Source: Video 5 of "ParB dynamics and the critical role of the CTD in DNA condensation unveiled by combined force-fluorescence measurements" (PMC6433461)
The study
The authors combine lateral magnetic tweezers with TIRF microscopy to hold single DNA molecules under controlled force while imaging the Bacillus subtilis chromosome-partition protein ParB, and ask how ParB interacts with DNA and what its C-terminal domain does.

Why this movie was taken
It is an example of the laminar-flow switching assay, done with purified components and no cells. A DNA molecule of about 24 kbp, lacking the specific parS site, is anchored to the coverslip and pulled sideways by a 1 µm magnetic bead; the total force is about 3.5 pN with flow. Two inlets deliver 250 nM ParB labelled with Alexa Fluor 488 or protein-free buffer; changing their relative flow rates alternates which solution reaches the DNA, at 200 µl/min total. Green (false colour) is labelled ParB; the DNA itself is not dyed. Single panel; nothing but the clock is labelled. Images were acquired at about 9.5 per second; the movie is 5X accelerated. The printed clock runs from 0:0 to 1:39, apparently min:s. No scale bar is visible.

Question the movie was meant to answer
Does fluorescence along the DNA molecule change as the solution is switched, and if so how, when and how fast?

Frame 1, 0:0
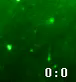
The system is one stretched DNA molecule and the ParB dimers that can bind it. In *B. subtilis*, ParB loads at parS and also binds surrounding DNA, building the partition complex that helps segregate the chromosome origin. Its C-terminal domain dimerises the protein and, in other work, carries a lysine-rich surface that binds DNA without sequence specificity (PMC5731820). As this DNA lacks parS, any coating should report nonspecific binding. About 24 kbp is roughly 8 µm of contour, and 3.5 pN should hold it nearly straight: ParB bridging condensed DNA only up to about 2.1 pN in earlier tweezers work (PMC4333373). Switching between ParB and buffer asks how fast dimers load, and whether they leave once free protein is removed.

At the start, labelled ParB appears on what is probably the tethered DNA: a narrow streak with one intense end that fades along its length. The intense end may be the surface anchor, with the fading caused by DNA rising out of the evanescent field toward the bead, but sparse or uneven binding would look similar. A diffuse round spot lies on the same line beyond the faint end and may be the bead carrying ParB. The other compact spots are probably ParB stuck to the glass or to other tethers. The uneven haze could be free ParB or uneven illumination, so this frame alone cannot say which solution bathes the DNA, or whether binding is rising, steady or falling.

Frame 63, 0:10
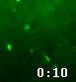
The DNA tether swings to a new direction while keeping its ParB. At about 0:2, in well under a second, the ParB-coated streak pivots by about 40° about its intense end, which supports that end being the surface anchor. The diffuse round spot jumps at the same moment, stays within several degrees of the streak's line and ends up at the same distance from the anchor to within about 1%. It is therefore probably the bead; DNA attached off its centre could explain part of the small misalignment. Drag from flow starting or changing probably adds to the magnetic pull and turns the net force, and the unchanged span argues against ParB condensing the DNA.

From 0:3 the orientation holds, and ParB on the DNA near the anchor fluctuates about a steady level, so the swing did not strip it off. The faint part toward the bead comes and goes. From about 0:9 the surrounding haze begins to thin, with no matching loss on the DNA yet. Free ParB may be starting to wash out ahead of any dissociation, although a change in illumination could also dim the haze.

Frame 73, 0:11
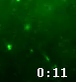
ParB is beginning to leave the DNA, probably because the buffer stream is displacing the protein solution. In about a second, the ParB-coated segment near the anchor loses roughly a quarter of its signal above the local haze, measured from a high point of its flicker, while the free-protein haze also keeps falling. The loss is little larger than earlier fluctuations, so it marks at most the start of unloading. The local haze has been subtracted and does not explain it. A nearby bright deposit, probably ParB stuck to the glass, stays as intense, so bleaching or lost focus is an unlikely main cause. This strengthens the washout reading left open at 0:10.

The tether keeps its direction and the bead its distance, so the DNA has neither broken nor recoiled. Such loss suits weak, nonspecific contacts that need free dimers to replace those that detach, but most of the ParB still coats the DNA. Because haze and coating decline together, solution exchange may set the pace, making this at most a lower limit on the true off-rate.

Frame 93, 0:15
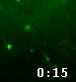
The DNA keeps most of its ParB after the small initial loss. From 0:11 to about 0:14 the segment near the anchor holds a fluctuating signal at roughly three-quarters to four-fifths of its level before 0:10, and the slight dimming at 0:15 is too close to the flicker to count as a further step. The haze keeps thinning over the same seconds and is down to about half, so buffer is probably still replacing protein solution.

The coat is therefore not simply proportional to the visible free protein. In bulk assays nonspecific binding was cooperative, half-maximal at roughly 240 to 275 nM dimer (PMC4333373), so occupancy in quick balance with the solution would be expected to fall steeply when free ParB halves. Bound dimers may be leaving more slowly than solution exchanges, or protein close to the glass, where flow is slow, may be replaced later than the haze suggests; these cannot be separated yet. The bead and the tether's direction are unchanged, so the DNA remains intact and extended, with no sign that ParB condenses it at this force.

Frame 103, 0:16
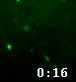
The ParB coat stays on the DNA while the solution around it keeps clearing. The haze falls clearly from 0:15 to 0:16, but the segment near the anchor stays similar in strength and length. This further separates the coat from the visible free protein. It fits dimers that dissociate over several seconds, unless the haze comes mainly from deeper solution or rebinding close to the glass masks the loss over one second.

The bead signal dims, as expected if the bead fluctuates in height within the evanescent field, while its position stays within its usual jitter. Its distance from the anchor is unchanged. The DNA therefore remains intact and extended, without condensation.

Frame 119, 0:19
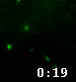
The DNA keeps most of its ParB while the surrounding protein solution thins to little more than a visible trace. Between 0:16 and 0:19 the haze falls steadily, yet the segment near the anchor shows no decline larger than its flicker, and its faint extension toward the bead remains intermittently visible. The coat thus lags the haze by several seconds. Release that takes seconds after free protein drops would produce this, perhaps helped by several DNA contacts or ParB neighbours. Protein lingering close to the surface could still allow rebinding, and the haze's last part may lie below the display's black level. ParB stuck to the glass beside the anchor could contribute to the brightest part, though not readily to the extension along the tether.

The bead recovers its signal and only jitters around one position. The DNA stays extended, without visible condensation.

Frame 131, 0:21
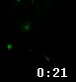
The DNA now begins to lose the bulk of its ParB. The segment near the anchor flickers until about 0:20, then falls to a thin, weak line by 0:21, losing almost half of its remaining signal in about two seconds while the last visible haze disappears. This is a larger loss than the small step near 0:11. It dims over most of its length rather than shrinking from one end, which suits dimers detaching all along the DNA better than sliding off an end.

The coat is therefore slow to exchange, not permanently bound: it reaches half its early level about six seconds after the haze does. Finite dimer lifetimes or slow replacement of protein near the glass would both give this lag. The bright glass-stuck deposit loses about a quarter over the same seconds and a weaker one beside the tether fades more, so bleaching or focus may contribute, although those deposits could also be releasing ParB into the buffer.

The bead dims but keeps its position, so the DNA remains tethered and extended.

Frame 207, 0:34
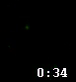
The DNA loses the rest of its visible ParB coat, so even the slowest-leaving dimers do not stay for long without free protein. The thin line shortens to a stub near the anchor by 0:23, a faint dot by 0:25 and a trace by 0:27; from about 0:28 nothing is detectable. With no visible haze left to supply rebinding, this tail probably reflects dimers detaching, and visible unloading takes roughly 17 seconds from the first drop. Because the background around the tether is already at the display's black level, a weak remaining coat would be hidden, so true release may last longer; in a companion buffer wash at similar flow the coat stayed visible for about 40 seconds. The retreat toward the anchor need not mean sliding, because ParB higher in the evanescent field would drop below detection first.

The glass-stuck deposit declines steadily over the same period and is almost gone by 0:34. It started much brighter, so its longer visibility does not by itself mean tighter binding. Bleaching may add to the losses, so this late decay is not a clean off-rate.

The undyed DNA is now invisible, but the bead, nearly lost at 0:29, reappears in the same place, so the tether is probably intact and extended.

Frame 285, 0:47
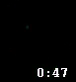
The DNA stays without visible ParB for the whole interval, as expected if its coat must be replenished from solution and buffer is still flowing past. Neither the streak nor the haze returns, so no detectable rebinding occurs. A few dimers below the display threshold, or ParB that is bound but bleached, would also look dark. Reloading to the original brightness when protein returns would argue that the sites had really been vacated.

The bead flickers, dimming around 0:38 to 0:40 and vanishing for single moments, then returning to about its earlier average, with no clear net change. Its position barely changes, so the undyed DNA is probably still tethered and extended under force. Height fluctuations probably cause the flicker: in related work with stretched tethers the bead occasionally left the evanescent field (PMC5831119). The last trace of the glass-stuck deposit also disappears by about 0:42, so no stable ParB signal remains to separate bleaching from release.

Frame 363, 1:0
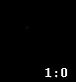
The DNA stays free of detectable ParB through 1:0, so roughly half a minute has now passed since its coat disappeared at about 0:28, with neither rebinding nor returning haze. This is what nonspecific binding that depends on a supply of free dimers predicts while buffer flows. It cannot exclude a few dimers, or bleached ones, below the display threshold.

The bead flickers at a weak level until about 0:51, then averages about half of that to 1:0. A bead riding slightly higher in the evanescent field, bleaching or loss of ParB stuck to the bead could each contribute, and the change is no larger than its moment-to-moment flicker. Because it keeps its place, the undyed DNA is probably still anchored and extended under force, ready to report reloading if protein returns.

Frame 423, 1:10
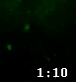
Labelled ParB is returning, and the DNA is beginning to reload. Until about 1:6 only the bead flickers. By 1:8 it is brighter, a spot on the glass beside the tether appears, and a barely detectable mark lies at the anchor. By 1:10 the haze has returned, strongest toward the bead side, and a short, weak streak extends from the anchor roughly toward the bead.

The likely cause is protein solution displacing buffer, with fresh dimers binding the DNA, bead and glass. Restored illumination or focus could brighten them together, but explains the returning haze less well. Signal near the anchor probably crosses detection first because the DNA lies deepest in the evanescent field there, so this need not mean preferred loading at that end.

Reappearance on the old line supports the inference that the undyed DNA stayed tethered and extended, with binding sites still available. The coat is far from its starting brightness, so full vacancy is untested, and solution exchange may set the pace.

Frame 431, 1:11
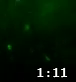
The DNA is taking up more ParB as protein solution keeps arriving. In about a second, the faint mark near the anchor becomes a clear short streak, brightening along its visible length rather than growing steadily from one end. This suits dimers landing directly from solution at many sites, as expected for nonspecific binding without parS, although the segment is too short to exclude some sliding or spreading.

The haze rises across the field over the same second, but it stays weak beside the anchor and cannot by itself account for the streak. The bead and the glass-stuck spot do not brighten comparably, which makes restored focus or illumination a less likely explanation than when I raised it at 1:10.

Loading follows the rising free ParB with no obvious lag, so solution exchange may again set the pace. The bead and the tether's line are unchanged, giving no sign of condensation; the DNA toward the bead still shows no clear coat, probably because it lies higher in the evanescent field.

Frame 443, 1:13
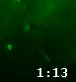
ParB continues to load onto the DNA, and its detectable coat now reaches farther toward the bead. From 1:11 to 1:13 the segment near the anchor gains little beyond its flicker, but a thin, faint extension appears along the tether line by 1:12, drops out briefly and is visible again at 1:13. Dimers binding along the whole molecule would produce this, with DNA higher in the evanescent field crossing detection later. Spreading from the anchor side would look similar, though the intermittent signal shows no steadily advancing front.

The haze rises much more than the coat, so loading no longer follows free ParB as closely as I suggested at 1:11. Much of the haze may come from deeper solution, while slow flow near the glass delays dimers reaching the DNA; slower binding is also possible. The glass-stuck spot brightens by about two-fifths over the same seconds, so some ParB is already reaching the surface, which favours slow or cooperative binding somewhat over delayed delivery. The bead stays in place, so the DNA remains extended without visible condensation.

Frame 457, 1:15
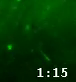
The DNA goes on gaining ParB, slowly and unevenly, as protein solution keeps arriving. The coat near the anchor fluctuates from 1:13 to 1:15 but ends somewhat brighter, and its thin extension toward the bead, which repeatedly fades and returns, is now clearer and more continuous. Because the far part drops out and reappears without an advancing front, dimers landing along the molecule remain more likely than spreading from the anchor. Thermal motion of the DNA through the evanescent field probably causes much of the flicker, though dimer exchange could add to it.

The haze rises across the field, including beside the tether, so part of the streak's gain is background; its sharper contrast at 1:15 still suggests added bound ParB. Reloading has now taken several seconds without reaching the starting brightness, perhaps because free protein near the glass is still climbing. The glass-stuck spot brightens slightly, while the bead keeps its place, so the DNA remains extended without visible condensation.

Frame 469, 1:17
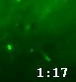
The DNA keeps loading ParB, and its coat near the anchor is now clearly denser. That segment strengthens in steps within the flicker from 1:15 to 1:17 and comes back close to its brightness before the buffer wash, so most binding sites near the anchor are occupied again as they were at the start. The extension toward the bead is still faint but also matches its early level. The haze beside the tether rises too, but by less than the streak gains, so bound ParB is probably accumulating. The coat's continued rise after the haze first returned fits slow or cooperative binding as well as delayed delivery through slow flow at the glass.

The uneven brightness along the tether probably reflects stronger evanescent illumination near the anchor. Preferred loading there, or ParB sticking to the anchor itself, is also possible. The glass-stuck deposit brightens too, and a faint spot between it and the tether becomes clearer, suggesting that the surface is adsorbing protein as well. A compact bright segment might suggest condensation, but the bead holds its distance, so the DNA remains extended under force.

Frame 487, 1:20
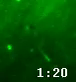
The DNA now holds a fairly steady ParB coat near the anchor, while its fainter coat toward the bead becomes easier to follow. From 1:17 to 1:20 the bright segment only fluctuates. The extension comes and goes but is longer and more continuous by 1:20, as expected if dimers occupy DNA higher in the evanescent field too; a faint, off-line patch beyond it is too weak to interpret.

The haze keeps rising without a matching gain near the anchor. Binding there may be approaching a balance between arriving and leaving dimers, or near-surface ParB may already have levelled off while deeper solution still fills. Three flickering seconds cannot establish a plateau. The glass-stuck deposit stays similar, and the bead keeps its position despite poorer contrast against the haze, so the DNA remains extended without visible condensation.

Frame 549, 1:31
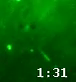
The DNA holds a steady ParB coat near the anchor while its coat toward the bead keeps growing. From 1:20 to 1:31 the segment near the anchor brightens and broadens around 1:24 to 1:25, thins by 1:27, then brightens and thins again, with no net gain beyond flicker. Over the same time the extension toward the bead becomes longer, more continuous and roughly half as bright again above the local haze. Near the anchor, eleven seconds support the plateau left open at 1:20: dimers probably exchange continually, with binding now near balance with release, and bleaching balanced by fresh dimers could add to the steadiness. Farther out, the DNA may still be filling, or this part may ride lower in the evanescent field.

The haze rises only modestly, so ParB delivery is probably also levelling off. The large glass-stuck deposit holds steady, while the smaller one beside the tether becomes about twice as bright, perhaps through further adsorption.

The coated segment keeps its direction and the bead its place, without visible condensation.

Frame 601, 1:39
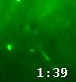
The DNA keeps its ParB coat to the end of the recording, close to steady state. The segment near the anchor brightens around 1:33, fades by 1:37, recovers at 1:38 and thins again at 1:39, fluctuating about the same mean it has held since about 1:20. The extension toward the bead has largely stopped growing, and the haze rises only slightly. Dimers are probably still binding and leaving at balanced rates: in a companion bleaching test of the same study, coated DNA regained part of its signal within about half a minute. Here, without a second wash, a stably bound coat would look the same.

The DNA lost its visible coat in buffer and, near the anchor, has now regained its original brightness, so occupancy depends reversibly on free protein, needs no parS, and the binding sites were available again after the wash. The coat toward the bead is now about twice as bright as before the wash, which may reflect the higher final haze and hence more free ParB, or DNA lying lower in the evanescent field. Recoating took roughly 10 seconds, but solution exchange may limit this as it did unloading.

The coated segment keeps its direction and does not shorten, so no condensation is visible. The bead stays put, and its dark flanks against the haze suit an opaque particle.

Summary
ParB dimers bind and leave a stretched DNA molecule lacking parS, so the coat reports nonspecific binding that depends on protein in solution. At 0:0 the DNA carries ParB, brightest near its probable surface anchor. At about 0:2 the tether swings by some 40° in under a second, probably as flow changes, but keeps its coat. From about 0:9 the haze of free protein thins. Around 0:11 the coat drops by only about a fifth to a quarter; most of it stays until about 0:19, then leaves over the next several seconds and is undetectable by about 0:28. The DNA stays dark for roughly 40 seconds, while the bead holds its place. From 1:8 to 1:10 haze and coat return together on the old line. Near the anchor the coat regains its original brightness by about 1:17 to 1:20 and then stays level, within flicker, to 1:39, while the coat toward the bead goes on brightening until about 1:31. Dimers are probably exchanging continually by then; a companion bleaching test shows recovery of the coat. The DNA shows no sign of condensation, as expected if about 3.5 pN exceeds the force ParB bridges withstand (about 2.1 pN in PMC4333373).

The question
Yes: ParB fluorescence on the DNA falls below detection in buffer and returns to its original level near the anchor when protein returns. Loss starts near 0:11, is slight until about 0:19, reaches half near 0:21 (about six seconds after the haze halves) and is complete to the eye by about 0:28, roughly 17 seconds after it began. Signal returns by 1:8 to 1:10, is half restored near 1:15 and full by about 1:17 to 1:20, so recoating takes roughly 10 seconds. The movie answers "whether", "how" and "when" clearly for one molecule and one cycle. It answers "how fast" only partly: solution exchange, bleaching and the display's black level blur the rates, and the haze stands in for an unmeasured concentration at the DNA.

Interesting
1. The coat outlasts the haze: about three-quarters of it remains when most visible free protein has gone (0:18), and it halves about six seconds later than the haze. A companion buffer wash shows a similar lag. Bound dimers may live for seconds, or protein near the glass may clear later than deeper solution. Confidence: moderate for the lag, low for cause. Test: vary flow rate, time exchange at the surface with a free dye, and add unlabelled competitor DNA to the buffer.

2. The bright glass deposits fade in buffer and return in the same places, so they too hold ParB reversibly. The largest outlasts the DNA coat to the eye, but it starts far brighter; it also refills earlier. Fixed sticky sites or collapsed DNA are possible. Confidence: high for the return, low for identity. Test: stain DNA afterwards, or treat with DNase.

3. From about 1:20 to 1:31 the coat near the anchor is level while the part toward the bead brightens by about half, ending about twice as bright as before the wash. Sites near the anchor may be close to balance while higher DNA still fills, or the tether may ride lower in the evanescent field. Confidence: moderate for the growth, low for cause. Test: titrate ParB and record bead height during loading.

